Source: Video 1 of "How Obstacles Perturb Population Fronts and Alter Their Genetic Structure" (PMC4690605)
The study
The authors use bacteriophage T7 spreading on a lawn of E. coli as a laboratory model of a population expanding into new territory that contains places where it cannot reproduce. They print the bacteria in defined patterns on agar with an inkjet printer and compare the spread with mathematical models.

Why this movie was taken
It is the basic example of the printed-lawn assay with a single obstacle. Yellow: susceptible E. coli BW25113 expressing Venus YFP. Red: a printed rhombus of E. coli lacking waaC (needed for phage adsorption; described as partially resistant), expressing mCherry. Phage is not labelled; where it lyses bacteria, fluorescence is lost and the area turns dark (the plaque). Phage was applied as a straight line close to the obstacle with a phage-soaked membrane strip; the paper does not label the dark band at the bottom of the first frame. Single view, fluorescence stereomicroscope, 37 °C, one image every 20 min, printed clock 0 to 24 h. Scale bar 1000 µm.

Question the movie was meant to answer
How do the position and shape of the plaque edge change over time on a lawn containing a resistant patch?

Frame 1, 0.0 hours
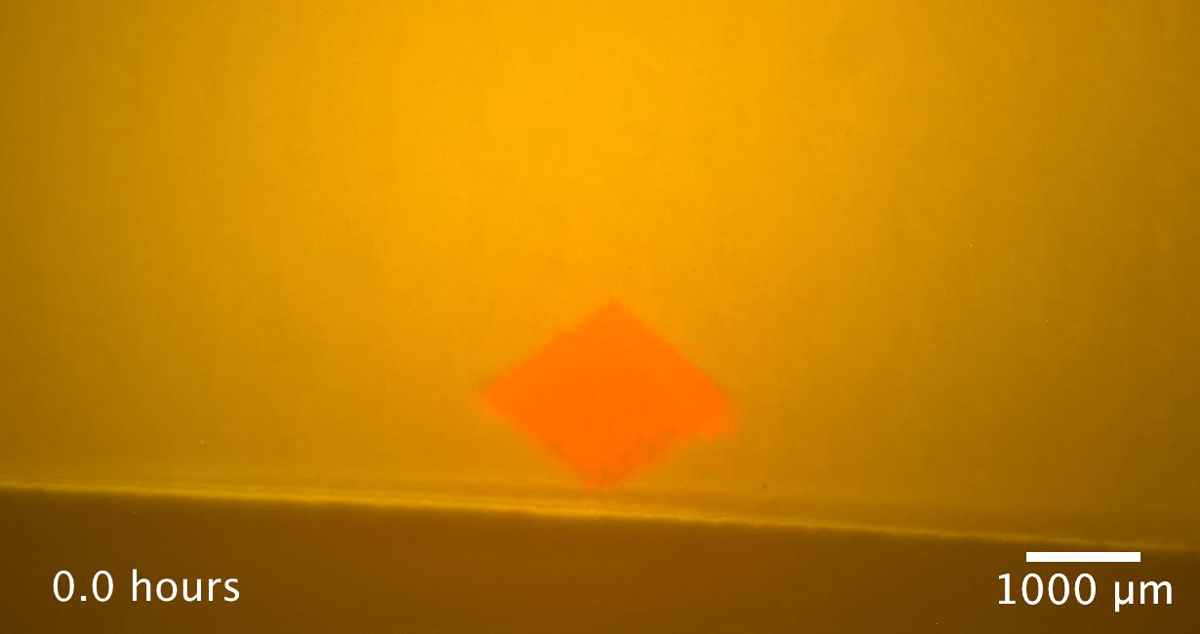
T7 spreads through this lawn as a chain of infections: a virion adsorbs to lipopolysaccharide on an E. coli cell, injects its DNA, and lyses the host, at 37 °C typically within about half an hour in growing cells, releasing a hundred or more progeny. These virions cannot swim, so they reach new hosts only by diffusion, and local diffusion plus replication should produce an advancing lysis front. The waaC mutants in the rhombus lack the heptosyltransferase that starts the inner core of lipopolysaccharide, so T7 adsorbs poorly and the patch should amplify little phage. The experiment asks what happens to a front that meets a region where it can barely reproduce.

For now, both populations look intact. Venus-expressing cells form a continuous lawn with no recognisable plaque, its gradual shading more likely uneven illumination than lysis. The mCherry-expressing mutants fill a sharply bounded patch, about 2.2 mm across and 1.6 mm long, with one corner almost touching the straight-edged dark band. That band is probably the phage-soaked membrane strip covering the lawn rather than a plaque, since clearing so wide and straight would be unlikely at time zero. Any early infections beside it would still be invisible, because Venus is lost only when cells lyse.

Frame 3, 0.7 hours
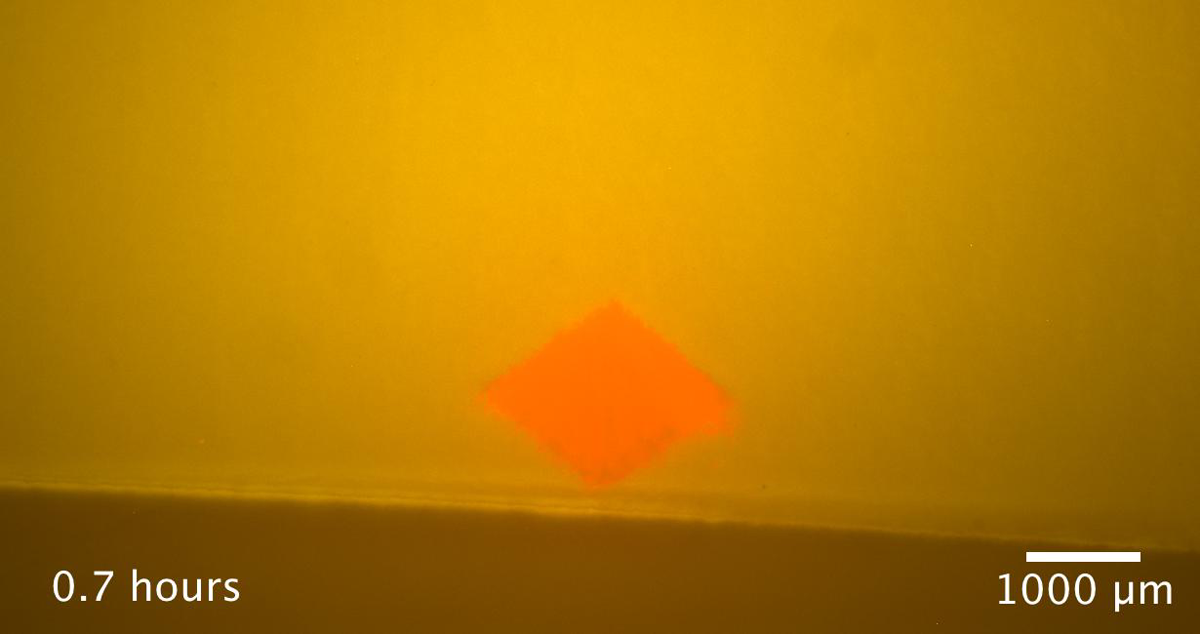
T7 has probably begun to lyse hosts along the inoculation line, although no clear plaque edge stands out after 40 minutes. Relative to distant lawn, Venus within about 0.1 mm of the membrane has fallen by roughly 5–10%, while lawn more than 0.3 mm away has changed by only 1–2%. That time is long enough for perhaps one infection cycle in growing hosts, so scattered first-round lysis among intact, Venus-bright neighbours would lower the signal only this much. Several rounds of local amplification are probably needed before a cleared zone stands out.

The edge of the dark band has stayed in place, which supports reading it as the membrane strip rather than a growing plaque. The bright rim along it has faded most; drying of liquid at the membrane edge could contribute, so this first dimming is not decisive until it spreads outward. The waaC mutants keep their mCherry signal and the patch its outline, but this does not yet test their resistance, because no visible front has reached them.

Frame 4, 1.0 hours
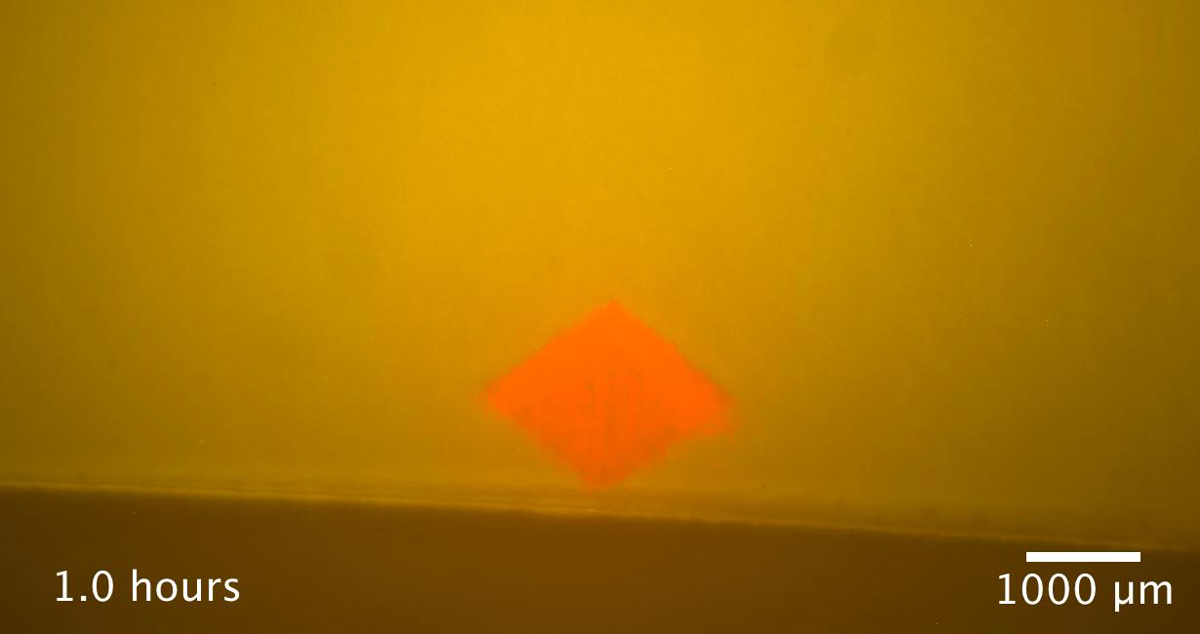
T7 is now clearing the lawn beside the membrane: Venus has dropped by roughly 10% at 0.1–0.15 mm from it, and somewhat more at its rim, relative to distant lawn since the start. The loss reaches about 0.2 mm and has widened since 0.7 hours, as expected if phage released by the first lysed hosts infect the next ones. It is still shallow, so most cells here probably remain unlysed and no sharp edge shows. The Venus lawn has also dimmed slightly across the whole view, including the membrane strip and millimetres from the inoculation line. Phage spreading by local diffusion and lysis could not act that far away so soon, so that part is an abrupt shift in exposure or illumination.

Faint darker streaks now show within the half of the mutant patch nearer the membrane, while its outline holds. Lysis of some waaC cells cannot be excluded, since their resistance is only partial. However, the susceptible lawn at the same distance from the membrane shows no clearing, and it should lyse first. The streaks more probably reflect uneven printed cell density, exposed as the mCherry signal drops below saturation.

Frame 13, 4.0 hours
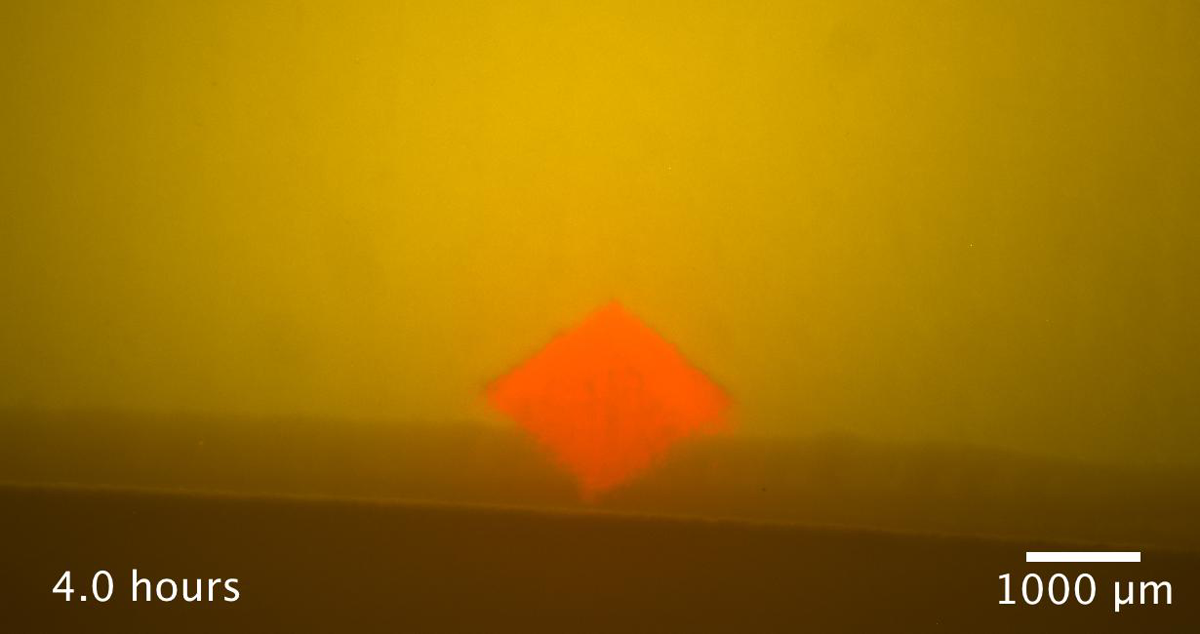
T7 has now built a self-sustaining lysis front. The faint dimming beside the inoculation line became a recognisable cleared zone by about 1.3 hours and reached about 0.3 mm by 2 hours. It has since advanced roughly 200 µm per hour, to about 0.7–0.8 mm by 4 hours. Extrapolated back, this advance starts within the first hour, so few infection rounds were needed before it became steady. The nearly steady advance fits diffusion into fresh hosts coupled to local amplification. The old dark edge stayed fixed while this zone grew ahead of it, which supports reading that band as the membrane.

The waaC mutants retain mCherry although the plaque now flanks the patch's near half, almost to its widest corners. The front is therefore passing on both sides while the patch resists visible lysis, probably because poor adsorption limits amplification there. The streaks have not deepened or spread, favouring uneven printed density. Elsewhere the front remains fairly straight, with no clear bend toward the patch. Unlabelled virions could still be diffusing inside it.

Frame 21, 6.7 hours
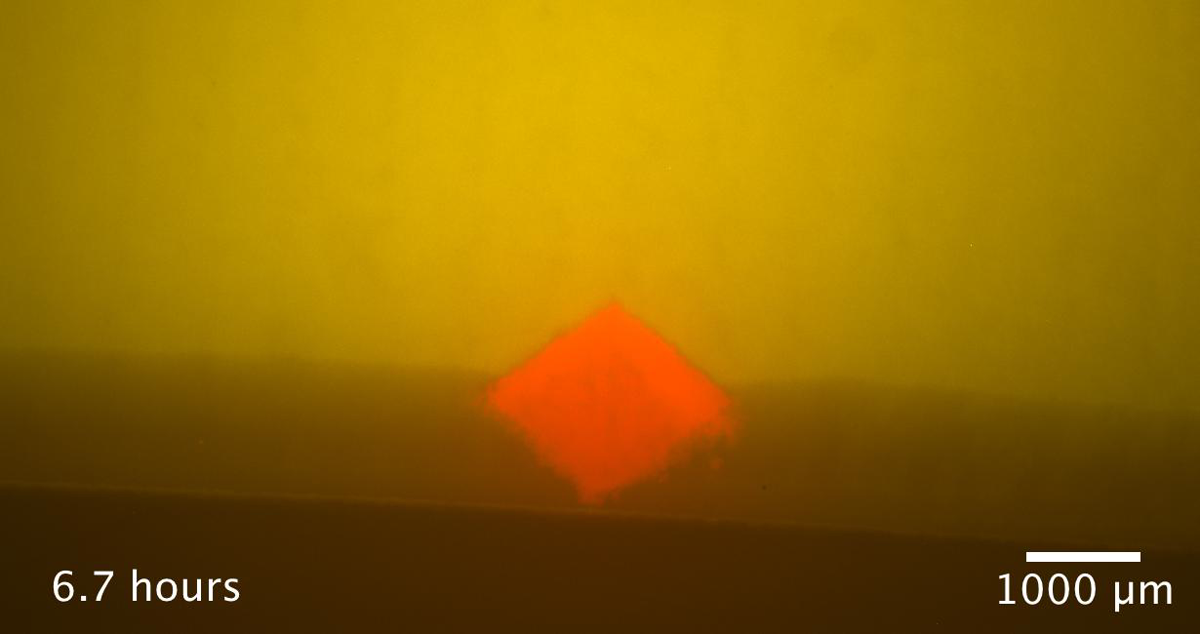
T7 keeps the front moving by infecting fresh hosts, and the two arms passed the patch's widest corners at roughly 5.3–5.7 hours. They covered about 0.5 mm in 2.7 hours, near 185 µm per hour. That is close to the earlier speed, so the susceptible lawn still supports amplification. Each arm probably advances on local hosts, with no need of phage from within the patch. Venus-expressing cells beyond the far corner remain unlysed, about 0.6 mm ahead of the arms, so the patch shelters them for now. The arms have yet to bend noticeably behind it.

The waaC mutants survive behind the passing front. Their mCherry patch persists, and its streaks have not deepened, further evidence against lysis there. Its plaque-facing margin has roughened and moved outward by about 40–60 µm, especially on one side, where small mCherry islands now lie slightly outside the former edge. These are probably mutants at the printed boundary growing into space and nutrients freed by lysis, though patchy lysis of mixed border cells could contribute.

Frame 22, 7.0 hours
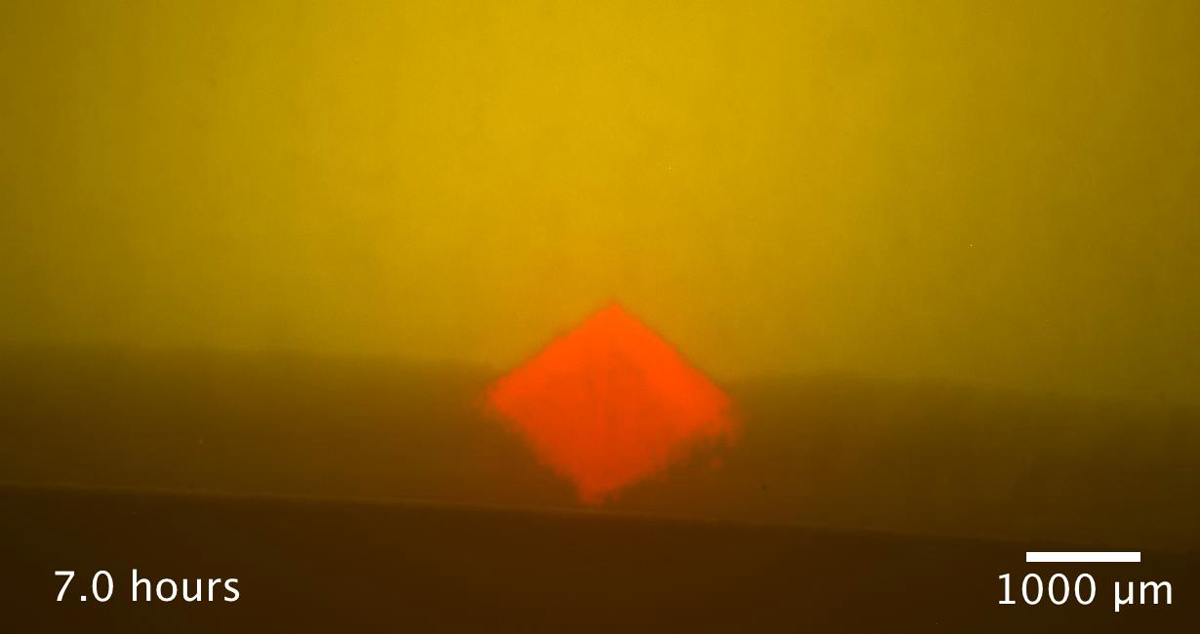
T7 advances another short step by lysing the next strip of susceptible hosts. Both arms gain about 50 µm in 20 minutes, roughly 150 µm per hour; over so short an interval and with so blurred an edge, this does not differ reliably from the earlier 180 µm per hour. The interval is no longer than about one infection cycle, so the newly cleared cells were probably infected before it began, and virions have probably already diffused some way into lawn that still looks intact.

The arms now touch the patch's far-side edges, beyond its widest corners, yet they remain nearly straight and have not visibly turned inward. Venus-expressing cells at the far corner are still unlysed, about 0.6 mm ahead. The waaC mutants keep their mCherry, and the islands along the roughened margin have not visibly grown, so any regrowth there is slow on this timescale.

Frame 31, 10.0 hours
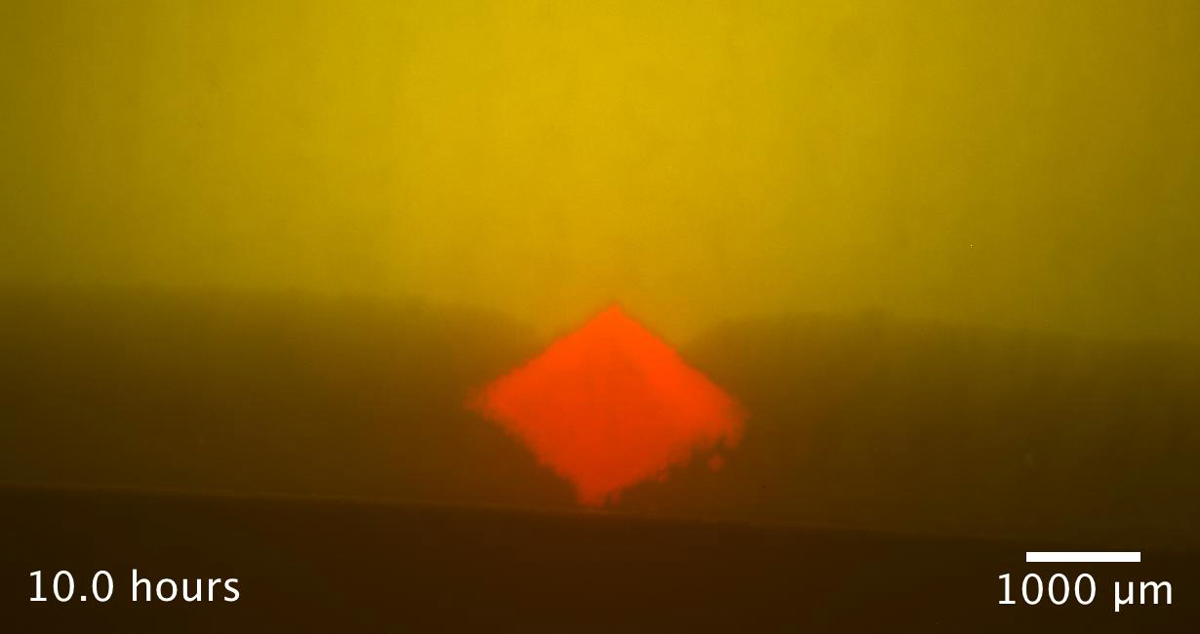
T7 now starts to wrap around behind the patch. Away from it, both arms gain about 0.5–0.55 mm in three hours, near 180 µm per hour, so susceptible hosts still sustain amplification at an almost undiminished rate. Next to the patch's far edges, however, the front curves back and trails by roughly 0.2 mm, a lag that became clear by about 9 hours. Virions probably have to reach this sheltered lawn sideways, around the widest corners, a longer route than straight ahead. Diffusive loss of phage into the patch could add to the delay. Venus-expressing cells at the far corner remain unlysed in a narrowing wedge between the arms.

The waaC patch has also spread by about 0.05 mm at each side corner and about 0.04 mm along its plaque-facing sides, and the detached mCherry island on the roughened side has brightened and rounded to about 0.11 mm across, like a growing microcolony. The far corner, still bordered by intact lawn, has not advanced. This strengthens the view that mutants grow into space and nutrients freed by lysis.

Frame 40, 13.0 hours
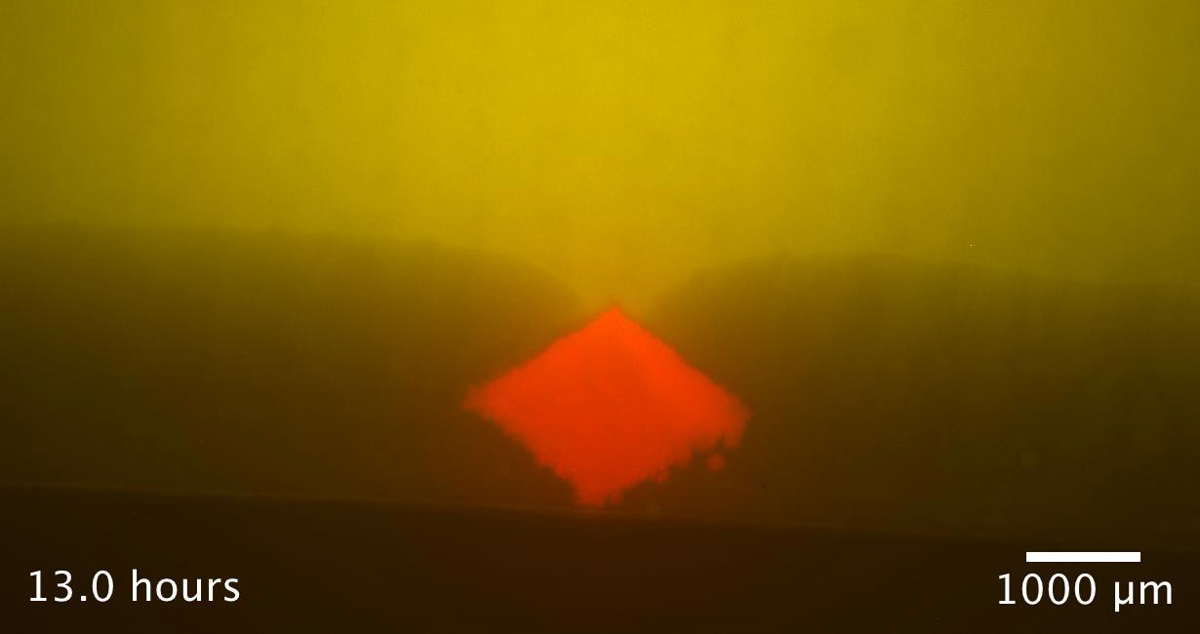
T7 closes in behind the patch by spreading outward from its two widest corners. Both arms gain another 0.5 mm or so in three hours, still near 175 µm per hour. The sheltered wedge of Venus-expressing cells narrows along the patch from roughly 1.5 to 0.7 mm, leaving unlysed hosts at the far corner. Each curved front now lies about 1.3 mm straight ahead of its nearest side corner, about 1.2 mm at 45° toward the patch and perhaps 1.1 mm along its edge, where mCherry glow blurs the reading. Such similar reach suggests that virions amplify at nearly the same rate whichever way they spread, so the longer route around the corner probably explains most of the lag. The small shortfall close to the patch leaves room for some phage loss into it, or for slower spread of a strongly curved front.

The waaC patch has widened by a further 40–55 µm at each side corner, much as in the previous three hours, and its mCherry island keeps enlarging, while its far corner stays put. Mutants beside the cleared lawn are therefore still growing, with little sign that nutrients have run out there.

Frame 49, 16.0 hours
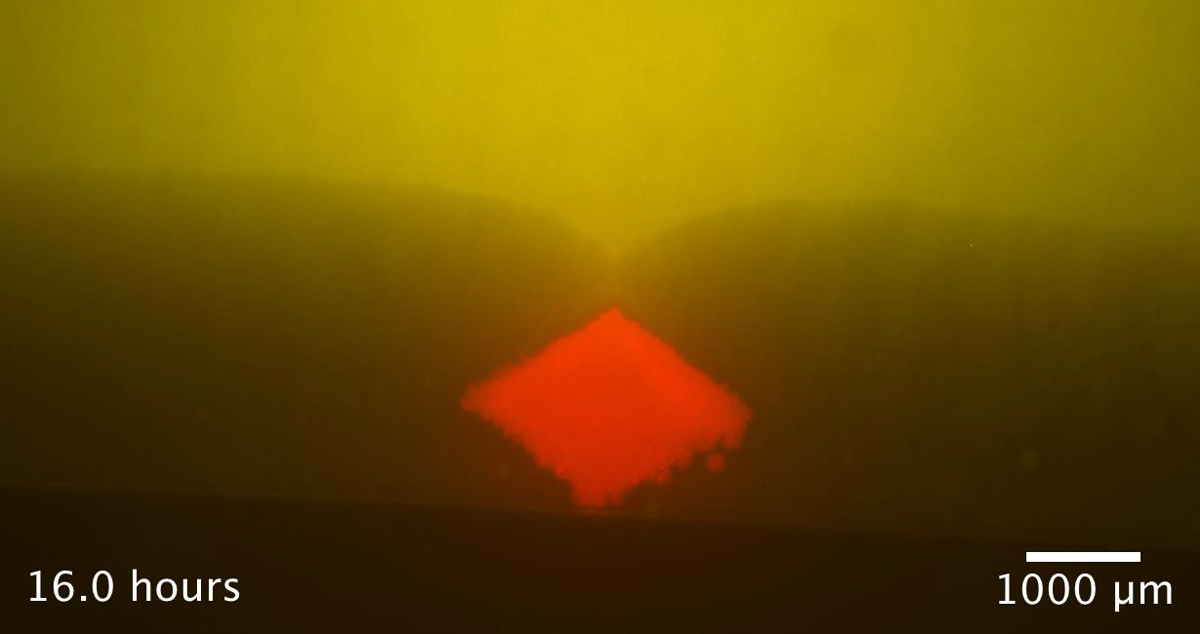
T7 now encloses the patch: the two arms meet at its far corner at roughly 14.5 hours, clearing the last sheltered Venus-expressing cells, and the merged front carries a kink into open lawn. Lawn level with that corner but far from the patch lysed by about 9–10.5 hours, so the detour cost roughly 4–5 hours. By 16 hours the kink lies about 0.35–0.5 mm beyond the corner. It moves roughly 200 µm per hour or slightly more, while the front elsewhere gains about 0.45–0.5 mm in three hours, near 160 µm per hour. Simple geometry probably lets the kink catch up: where two fronts meet at an angle, their junction moves faster than either, so the dent, now about 0.6 mm deep, should keep shallowing. The kink lies about 1.7 mm and the front straight ahead about 1.8 mm from the side corners, supporting the view that path length around the patch sets most of the delay.

The waaC mutants keep their mCherry. The patch's side corners and island have filled in and enlarged slightly, but its far corner has not grown into newly cleared lawn. Lysed neighbours alone therefore do not trigger rapid regrowth; depleted nutrients or the short time since clearing could explain this.

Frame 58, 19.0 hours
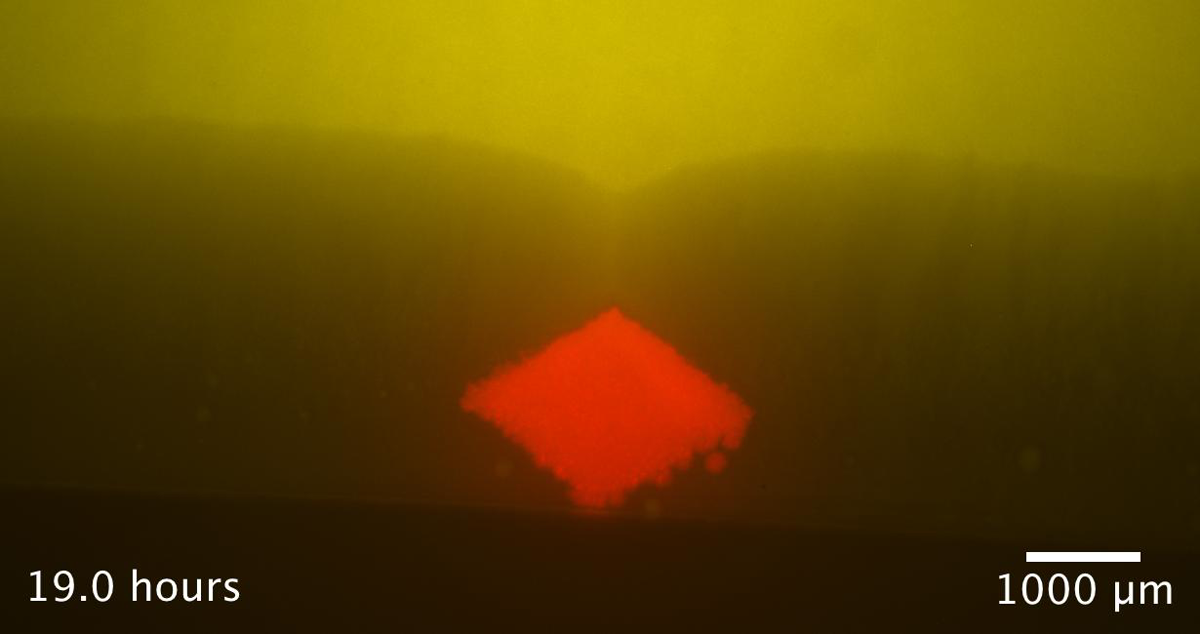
T7's merged front is filling in the dent behind the patch. Over three hours the kink advances about 0.6 mm, near 200 µm per hour, to roughly 1 mm beyond the far corner. The front elsewhere gains only about 0.44 mm, near 150 µm per hour, so the dent shallows to about 0.35–0.45 mm. Kink and front straight ahead both lie about 2.2–2.25 mm from the side corners. Two curved fronts meeting at this angle would move their junction about 1.2–1.4 times faster than either front, which matches, so geometry alone suffices.

The slower overall advance compared with 175–180 µm per hour earlier suggests that ageing, nutrient-limited hosts yield fewer phage or lyse later. A faint seam of Venus remains along the arms' meeting line, probably because lysis there is recent. The waaC patch widens only about 0.03 mm at each side corner and its mCherry island still enlarges slightly, while the far corner stays put, so regrowth continues but is slowing, perhaps as nutrients fall. In lawn cleared many hours ago, several compact Venus-bearing spots are brightening, and the largest is now roughly 0.16 mm across. They are probably small colonies of the original host that survived T7.

